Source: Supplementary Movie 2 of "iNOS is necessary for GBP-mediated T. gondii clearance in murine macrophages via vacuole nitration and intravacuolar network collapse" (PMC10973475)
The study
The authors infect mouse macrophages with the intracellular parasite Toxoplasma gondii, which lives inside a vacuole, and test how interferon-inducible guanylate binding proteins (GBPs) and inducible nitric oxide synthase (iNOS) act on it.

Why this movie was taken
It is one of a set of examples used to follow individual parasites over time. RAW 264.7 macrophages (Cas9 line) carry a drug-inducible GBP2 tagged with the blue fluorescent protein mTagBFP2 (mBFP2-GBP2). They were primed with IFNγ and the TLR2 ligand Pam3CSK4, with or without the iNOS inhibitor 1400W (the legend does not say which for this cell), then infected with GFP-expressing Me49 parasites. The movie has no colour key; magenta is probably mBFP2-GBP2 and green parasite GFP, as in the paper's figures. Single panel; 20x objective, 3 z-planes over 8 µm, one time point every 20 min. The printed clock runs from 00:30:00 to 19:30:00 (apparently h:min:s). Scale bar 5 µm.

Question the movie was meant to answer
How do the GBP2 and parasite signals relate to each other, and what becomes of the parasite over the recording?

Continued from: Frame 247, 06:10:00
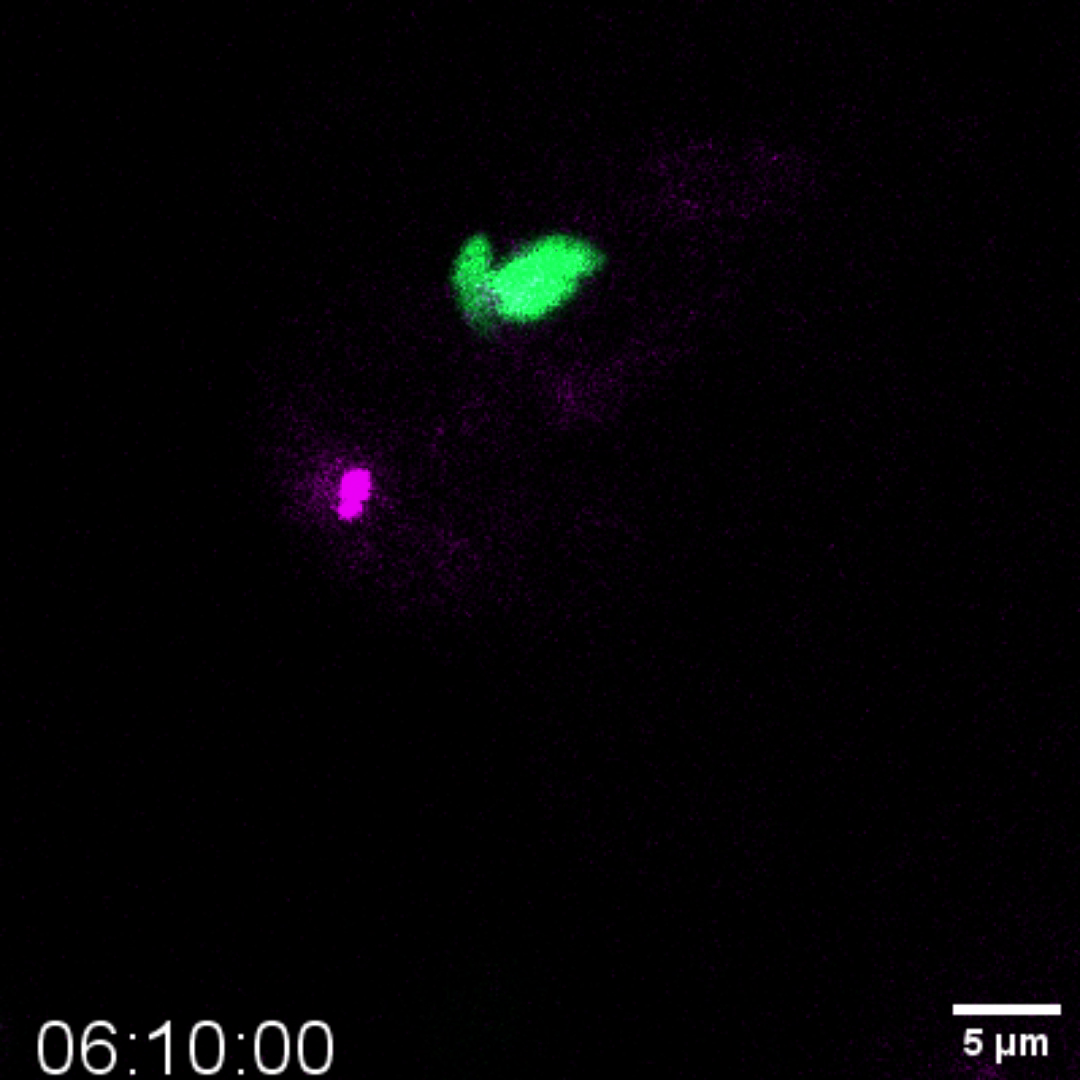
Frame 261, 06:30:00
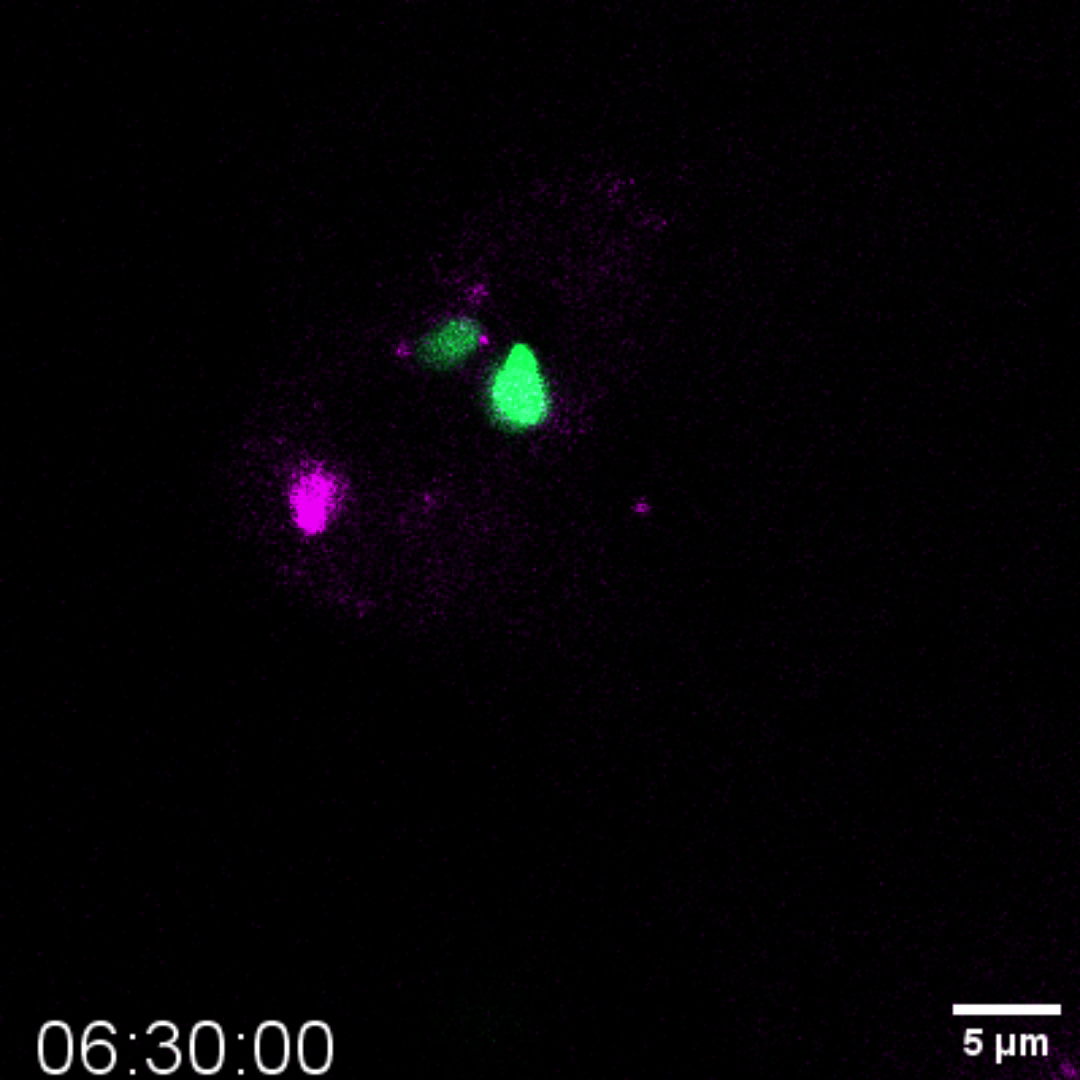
GBP2 may be starting to engage the dimmer of the two parasites, but only as scattered spots. Small GBP2 puncta, up to about 1 µm across, now lie at both of its ends, with another just beyond its flank, whereas at 06:10 there was only a trace at the junction. They could be first patches on a vacuole or GBP2 vesicles passing nearby. Another punctum lies far from both parasites, so closeness alone does not prove targeting. This parasite's GFP has dimmed further, yet stays contained in an oval about 3 µm long. Focus or tilt probably explains that, though slow loss of cytoplasmic GFP is possible.

The brighter parasite has no detectable coat and looks intact, its teardrop shape probably a tilted tachyzoite. The two have separated slightly while both moved 3–5 µm inward, between areas of diffuse GBP2. That makes an intracellular position more plausible, but lying over or under the macrophage is not excluded.

The older GBP2 body persists with a softer edge, probably from focus rather than disassembly.

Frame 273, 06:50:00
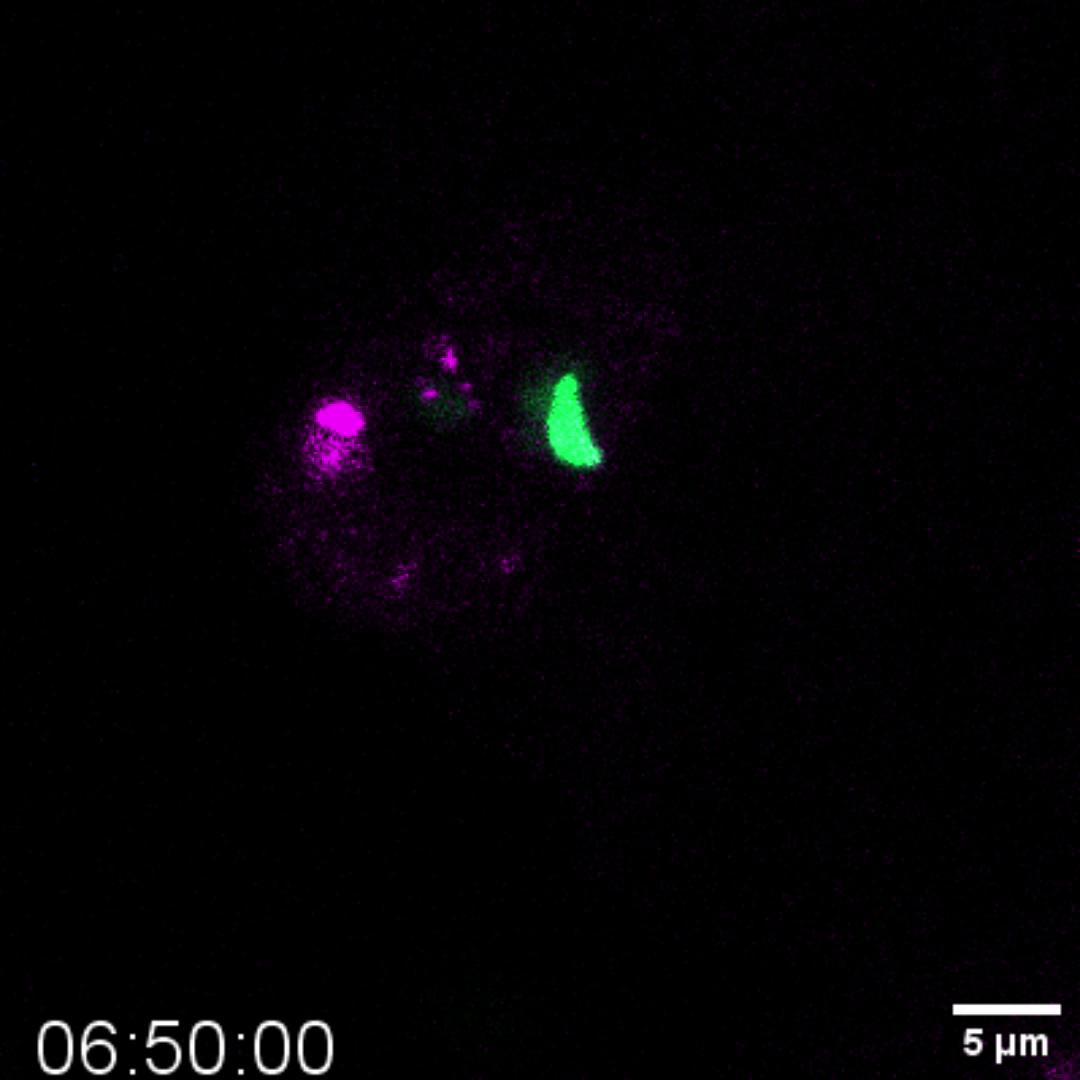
The dimmer parasite is probably losing its cytoplasm while GBP2 gathers around its site. Its GFP, fading since 06:10, falls to about a sixth of its 06:30 level and is now a faint smear about 2–3 µm wide, and three or four brighter GBP2 puncta cluster at its edge. Puncta and residual GFP have shifted about 3 µm together, which favours real association over passing vesicles. Bleaching is unlikely because the neighbouring parasite remains bright. The pattern fits vacuole disruption followed by parasite permeabilization and GFP leakage, but neither rupture nor a closed GBP2 coat is visible, and no GFP is yet detectable in the surrounding cytoplasm. Alternatively, the parasite may have left the imaged planes or moved into the faint GFP haze beside its neighbour.

That neighbour is a sharp crescent without a GBP2 coat, now about 3 µm farther on and apparently intact. GBP2 is therefore engaging the two parasites unequally, perhaps because only one is in a targetable vacuole.

The older GBP2 body has moved about 3 µm and lies much nearer the puncta; it now has a dense part and a diffuse part, from fragmentation or tilt. It shows no visible transfer of GBP2 to them.

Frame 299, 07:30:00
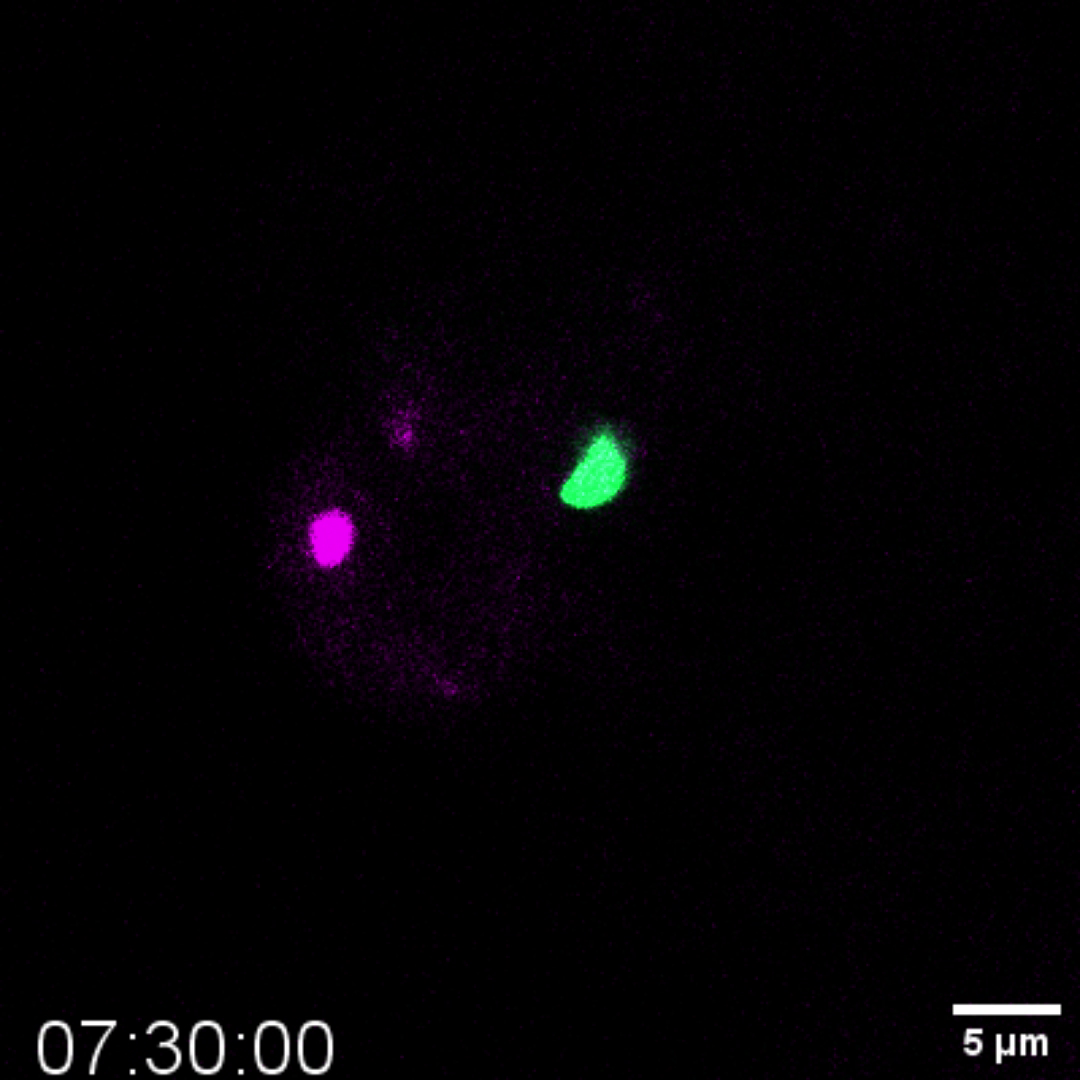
GFP begins to appear in the macrophage's own cytoplasm as the faded parasite loses its signal, which suggests that the parasite is leaking. At 07:10 a faint GFP smear lies against GBP2 puncta that have gathered into one small patch. By 07:30 the smear is barely a trace, and a weak, diffuse GFP haze, absent at 07:10, spreads through the smaller GBP2 zone around it at about three times that zone's earlier level. The zone holding the old GBP2 body stays at background. A parasite whose vacuole and membrane have been breached would release its GFP in this way, and GBP2 had clustered at this parasite beforehand. The haze is still very weak, however, and the GBP2 patch dims at the same time, so part of the parasite's fading may be focus.

The other parasite remains bright, sharply bounded and about 4 µm long, apparently intact, unreplicated and without a GBP2 coat, so it is not the obvious source of the haze. It moves about 2.5 µm after 07:10, broadly with the macrophage's diffuse GBP2, which fits an internal or attached parasite.

The older GBP2 body travels about 5 µm in that same shift, probably carried by the macrophage. It is compact again, favouring tilt over the fragmentation I suggested earlier.

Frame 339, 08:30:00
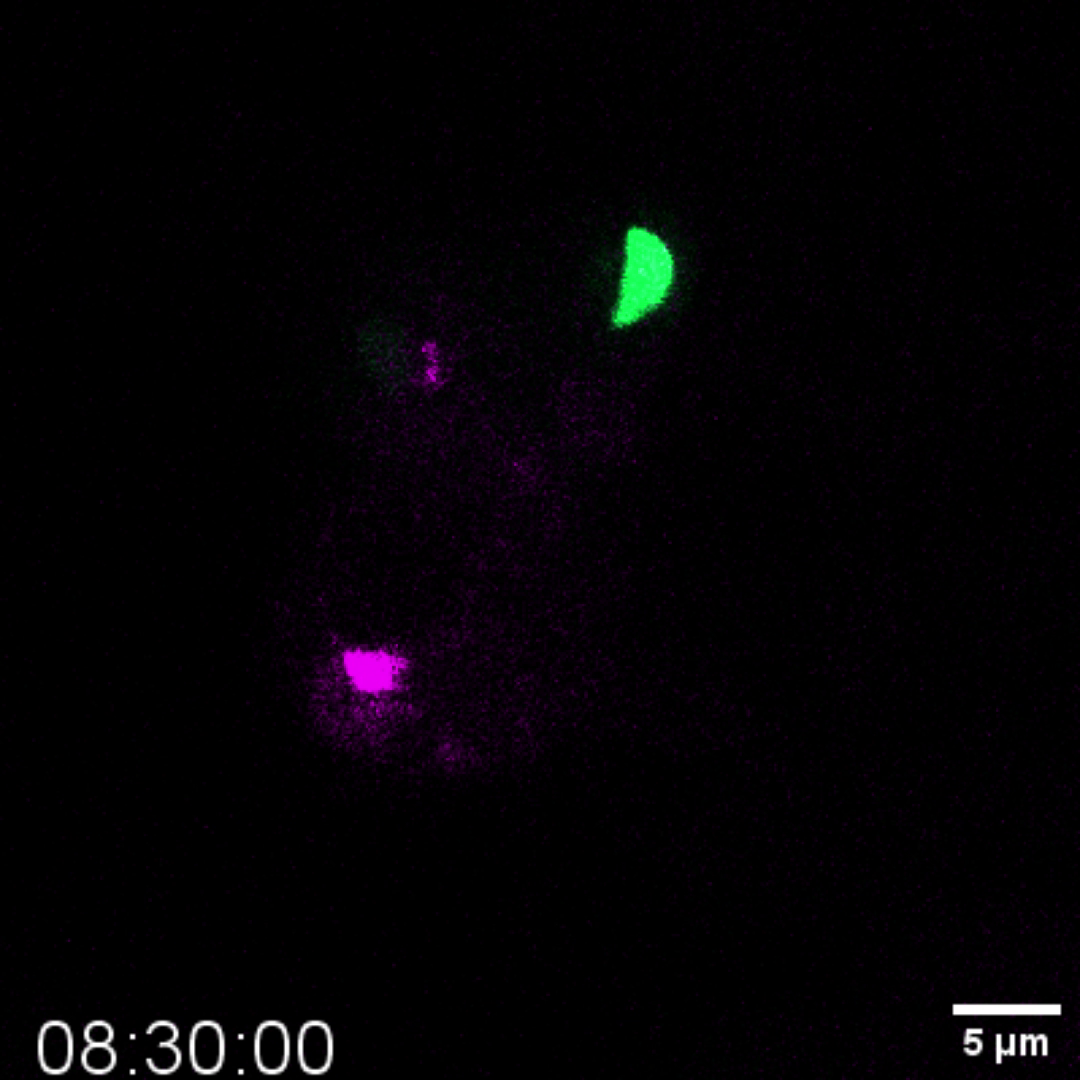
A macrophage is filling with GFP, the clearest sign so far that a parasite has lost its cytoplasm. The haze that began at 07:30 roughly doubles by 07:50 and goes on strengthening to 08:30, covering a cell-shaped area about 10 µm across. It stays about a hundredth as bright as a parasite, which would fit one parasite's GFP diluted through a macrophage. The zone with the old GBP2 body stays dark even where diffuse GBP2 is equally strong, so bleed-through is excluded and the two zones are almost certainly separate macrophages. The faded parasite is the likely source: GBP2 clustered on it and its GFP collapsed just before. In IFNγ-treated fibroblasts, Toxoplasma becomes permeable to cytosolic proteins about 20 minutes after its vacuole ruptures (PMC2629126). An unseen parasite in the same cell, or autofluorescence, could also contribute.

A dim GFP patch about 2–3 µm wide persists to 08:30, with GBP2 2–3 µm away on changing sides. Both sharpen after 07:30, so part of that dip was focus; the patch may be a damaged parasite beside vacuole remnants.

The bright parasite keeps its own GFP. After 08:10 it shifts about 7.5 µm to lie as a 4–5 µm crescent beyond the diffuse GBP2, yet at the edge of the GFP-filled cell, so it has not clearly left.

The old GBP2 body moved about 7.5 µm by 07:50, then settled in the other macrophage, without visible breakdown.

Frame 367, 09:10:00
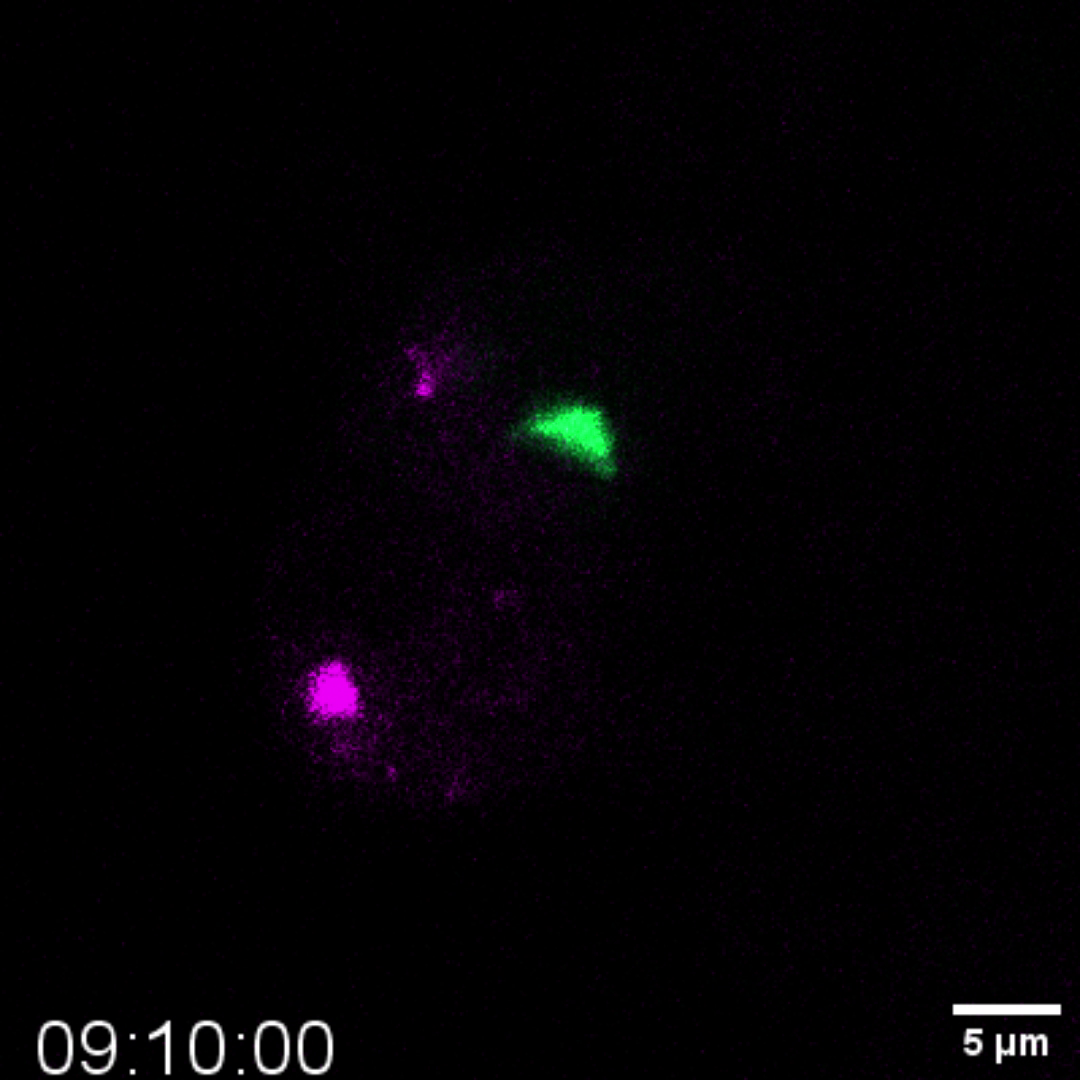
The GFP released into one macrophage is now at its strongest and stays there, so that cell's membrane is still holding it in. The haze fills the cell evenly, including a GBP2-poor region that is probably the nucleus, which free GFP can enter, while the neighbouring macrophage with the old GBP2 body remains dark. In fibroblasts, parasite death is followed within about an hour by host necrosis with loss of cytosolic protein (PMC2629126); this macrophage shows no such loss at about an hour and a half.

The bright parasite is still at this cell, without a GBP2 coat. It moves about 6 µm along it by 08:50, then only 2 µm by 09:10. Its GFP stays strong and its wedge shape and softer edge probably reflect tilt, with no sign of lysis or replication. A faint GFP patch beside it at 08:50 is gone by 09:10, perhaps another out-of-focus parasite or its own tilted end.

The faint GFP patch swings around the small GBP2 patch, staying 2–3 µm away, and is dimmer by 09:10 as a GBP2 haze spreads toward it. The shared turning supports a physical link, perhaps a damaged parasite beside vacuole remnants. The old GBP2 body persists, compact and free of GFP, six hours after the first egress.

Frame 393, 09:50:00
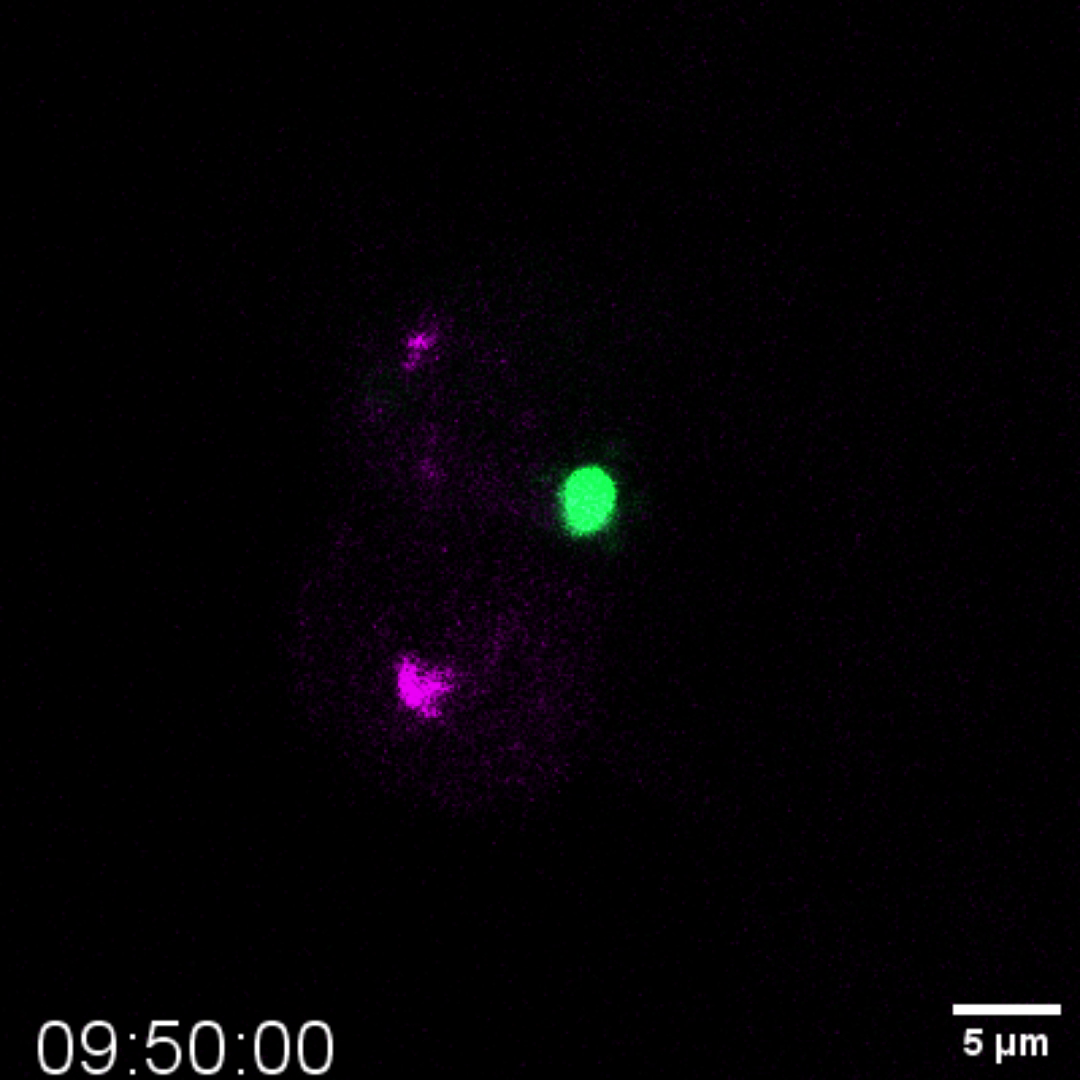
The bright parasite stays where the two macrophages meet without drawing in GBP2, and still looks viable. It moves about 4 µm along the margin of the GFP-filled macrophage by 09:30, then under 2 µm, settling in the notch between that cell and its GFP-free neighbour. Its wedge becomes a teardrop, then a smooth oval about 3 µm long. Strong, sharply bounded GFP makes an upright, end-on tachyzoite likelier than damage-related rounding, and there is no sign of replication. A parasite outside both cells, wedged between them, or one in an untargeted vacuole would fit.

The GFP haze keeps its level and still stops at the boundary with the neighbour, so the two cells share no cytoplasm. Inside the GFP-filled cell, the faint GFP patch continues to dim, yet lies about 2.5 µm from the small GBP2 patch on one side at 09:30 and on nearly the opposite side at 09:50. Continued pairing favours a damaged parasite tethered to vacuole remnants, though a signal this weak cannot prove it. The GBP2 haze of 09:10 did not develop into a coat.

The old GBP2 body, in the neighbour, shifts about 4 µm inward after 09:30 and becomes notched, probably by turning or deforming, without visible breakdown.

